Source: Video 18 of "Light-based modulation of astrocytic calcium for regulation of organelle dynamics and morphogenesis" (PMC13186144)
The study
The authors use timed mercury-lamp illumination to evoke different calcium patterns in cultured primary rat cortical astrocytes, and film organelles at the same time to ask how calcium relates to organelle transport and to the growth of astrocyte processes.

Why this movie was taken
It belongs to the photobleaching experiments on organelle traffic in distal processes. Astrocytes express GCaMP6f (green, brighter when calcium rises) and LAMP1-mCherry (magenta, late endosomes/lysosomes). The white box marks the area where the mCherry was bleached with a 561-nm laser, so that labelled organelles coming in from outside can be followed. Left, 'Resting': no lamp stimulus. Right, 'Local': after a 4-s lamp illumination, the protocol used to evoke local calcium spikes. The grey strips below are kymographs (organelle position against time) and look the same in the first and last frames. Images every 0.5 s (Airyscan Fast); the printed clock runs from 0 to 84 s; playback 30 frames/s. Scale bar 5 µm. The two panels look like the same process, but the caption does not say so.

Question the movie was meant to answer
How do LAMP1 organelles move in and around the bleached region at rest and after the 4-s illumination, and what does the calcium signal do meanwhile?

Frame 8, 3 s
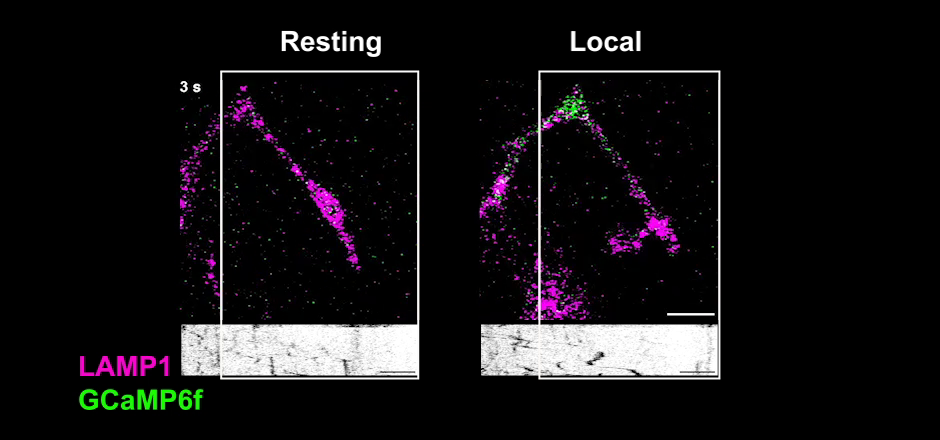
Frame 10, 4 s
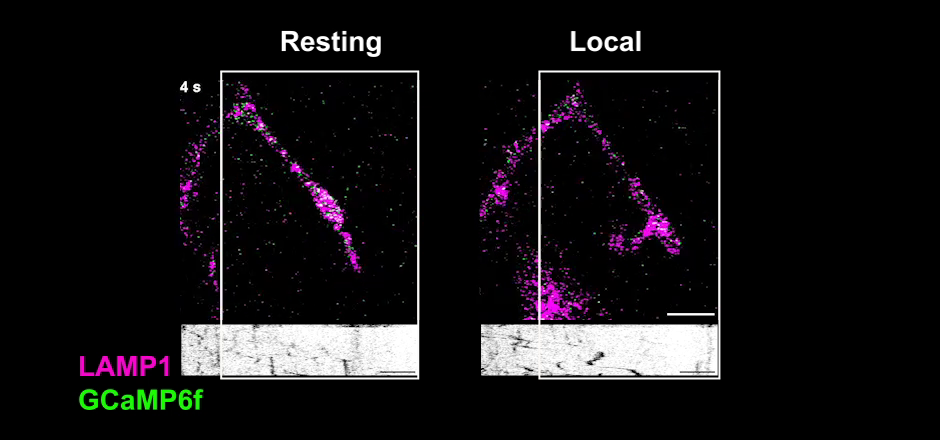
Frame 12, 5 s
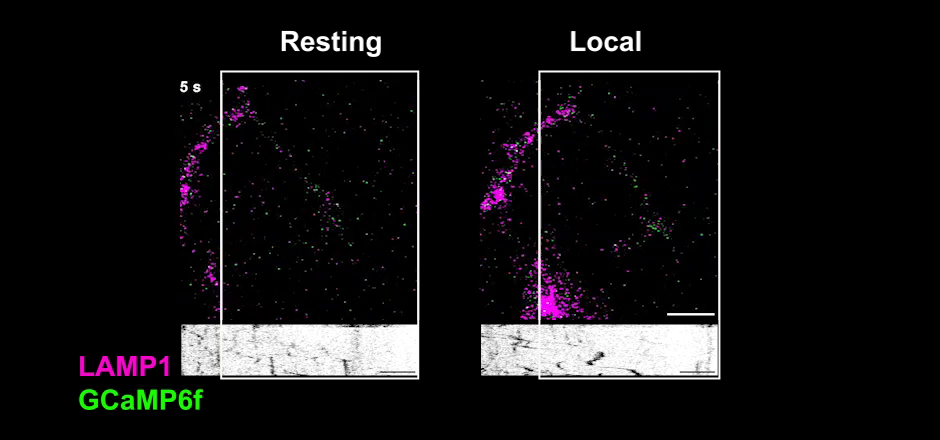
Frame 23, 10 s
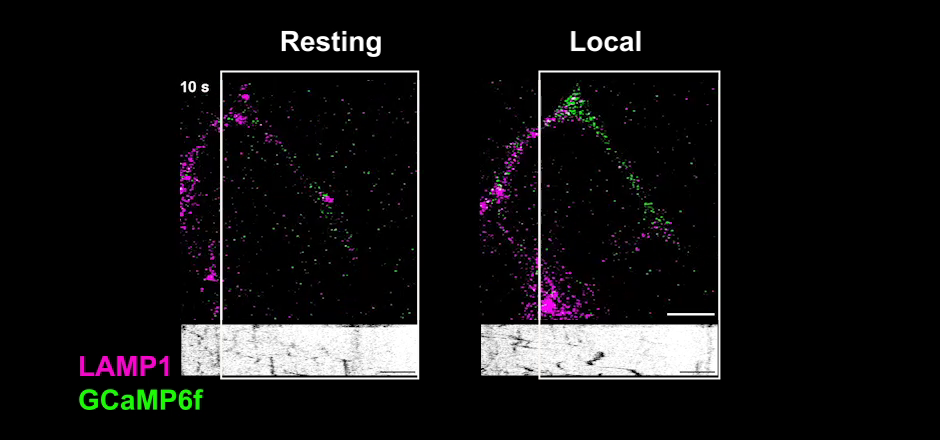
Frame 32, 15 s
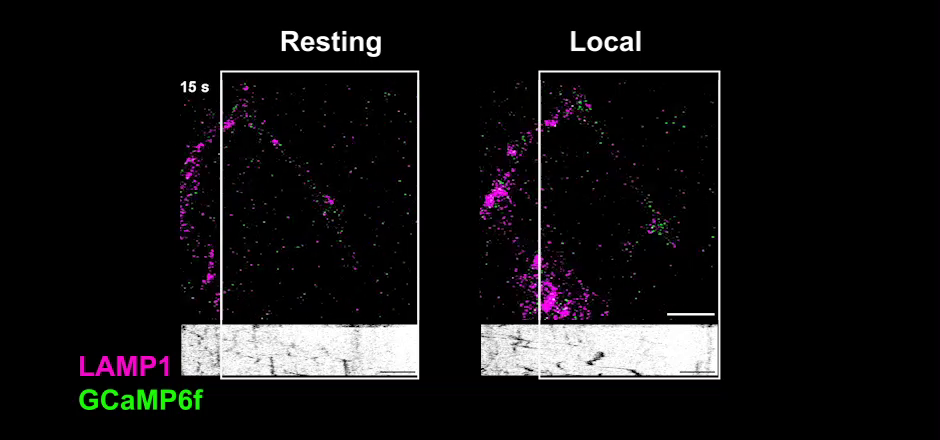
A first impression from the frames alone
Calcium events begin where LAMP1 organelles are densest. Seen: each clear event starts in a LAMP1-rich stretch. The resting swelling leads at about 3.5 and 84 s, the Local fork at about 7.5 and 41.5 s, and the Local limb with its dense clump at about 2.5 and 67 s. GCaMP6f overlaps the limb clump around 9 and 66 s. The thin, LAMP1-poor shaft never leads. At the fork and swelling the density is known from before bleaching, so the organelles are presumably still there but dark. Known: late endosomes/lysosomes can release calcium and form contacts with endoplasmic reticulum that can trigger IP3-receptor release. Inference: organelle clusters could define calcium initiation sites, so causality would run from organelle to calcium, opposite to the direction the movie tests. Main confound: these stretches are also the widest, so they hold more GCaMP6f and cross the display threshold first. The broad LAMP1 patch shows no event, which is a counterexample if it expresses the sensor.

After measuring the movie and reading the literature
Calcium events start at swellings; lysosome role untested
In this astrocyte process most calcium flashes (10 of 14) begin where lysosomes gather, but these places are also rich in calcium sensor and mostly wide, and nothing here shows that the lysosomes set the starting place.

What is missing comes first: without a volume marker, lysosome displacement or channel block, this movie cannot test whether lysosomes cause calcium onset.

The first reader said each event begins in a LAMP1-rich stretch. Grouping regional rises above 5 robust SD, I count 14 events. Ten lead in the resting swelling, Local fork or limb clump; two tie with a LAMP1-poor stretch (7 and 87); two show the apex, with moderate LAMP1, first or largest (resting 155, Local 147). So the tendency is there, but 'each' is wrong. The last resting event is cut off, since the movie freezes at about frame 170.

The tendency is confounded. Green at rest follows LAMP1 along the process (r 0.64-0.70). After dividing by it, peak response correlates with LAMP1 at rest (0.51) but not in Local (-0.03). Noise is lowest in the sensor-rich clump (0.10 of F0 against 0.19-0.23 in the shaft), so small events are detected more easily there; three of the ten leads are such small clump-only events. Green is inflated where magenta is strong before bleaching, so two of the 14 events are less safe.

Other movies disagree with each other. In untreated Video 15, 12 of 13 detected onsets are in LAMP1-rich regions, which favours the reader, yet eight are at the frame edge, where events may enter from outside, four of these rise nearly everywhere at once, and the equally LAMP1-rich upper limb leads none. The lowest-LAMP1 corner leads at 328, and corner and bridge at 401. In Video 11, unbleached, the single main event is unrelated to LAMP1 (r -0.18 to -0.01). Video 14 was not mapped. LAMP1 arrival at the apex is ambiguous: no event as large followed, but baseline rose and one apex-only event came later.

My best explanation, about 65% and inferred, is recurring hotspots at swellings, forks and sensor-rich stretches, where organelles also collect. The source paper reports hotspots, about 80% reuse by light-evoked spikes, and IP3R dependence. Initiation at nodes of astrocyte processes is published. I found no LAMP1-onset analysis in the passages and Figs 1, 3, 6 and S2. Lysosomal control stays possible (about 12%) given IP3R-lysosome contacts and fly TrpML. What is left as new is one confounded association in one movie.

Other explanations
(1) Sensor amount and detection threshold alone create the apparent onset: about 18%. For: noise is lowest and F0 highest at the clump, which supplies 5 of the 10 LAMP1-rich leads alone, three of them small. Against: clear leads at resting 170 (swelling 8.3 SD, shaft 0.1), Local 54, and the ordered wave clump 136, apex 138, fork 139.

(2) LAMP1 clusters set the sites through TRPML1/TPC or ER contacts: about 12%. For: 10 of 14 leads, 12 of 13 in V15, resting r 0.51; IP3Rs favour ER-lysosome contacts in HeLa/HEK cells; TrpML drives Drosophila astrocyte microdomains. Against: V11 (one event), V15 upper limb 0 of 13, V15 corner. Bleached organelles are invisible, so not excluded.

(3) Calcium events gather LAMP1 at these sites: about 5%. For: the paper reports calcium-dependent transport. Against: swelling and fork were dense from frame 1; not timed here.

(4) Bleach, codec or cross-talk artefact: can affect the 2 of 14 events in frames 1-11 and weakly biases quiet frames; cannot explain green rises such as 54, 136 and 170.

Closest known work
Nearest opened: PMC7170846 (passages): calcium signals in astrocytic processes start at nodes, bulbous enlargements usually at branch points. Same: onset at enlargements and spread along shafts. Differs: brain slices, nanoscale, no LAMP1. Left as new: only a confounded LAMP1 association in 14 events of one movie.
PMC13186144, source (partly read): hotspots reused at rest and after light, IP3R-dependent; no LAMP1 link found.
PMC6302550 (passages): IP3Rs associate with ER-lysosome contacts and deliver Ca2+ to lysosomes; HeLa/HEK, not initiation.
PMC7721441 (passages): TrpML drives Drosophila astrocyte microdomain events, from lysosomes or cell cortex; no onset-density map.
PMC5686115 (abstract only): signals start at immobile IP3Rs near ER-plasma membrane junctions. PMC8302619 (abstract only): KRAP licenses these IP3Rs.
PMC10058390 (abstract only): NAADP calcium signalling in astrocytes, no initiation map seen.

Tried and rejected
F0-normalised response versus LAMP1: positive at rest (0.51), none in Local (-0.03). LAMP1 arrival at the apex: ambiguous (no larger event; baseline up; one apex-only event at 147). Apex amplitude as counterevidence: withdrawn as an onset test, since other regions rose first. V11: one event, no relation. V15: 13 detected onsets (lower limb 8, distal 4, corner 1); 4 lower-limb ones (415, 455, 480, 491) rise in most or all regions at once, and the frame-401 corner/bridge lead was missed by the detector. V14: onset not mapped. V12: events seen, onset not scored. Not run: chance test of 10 of 14, volume normalisation, any perturbation.

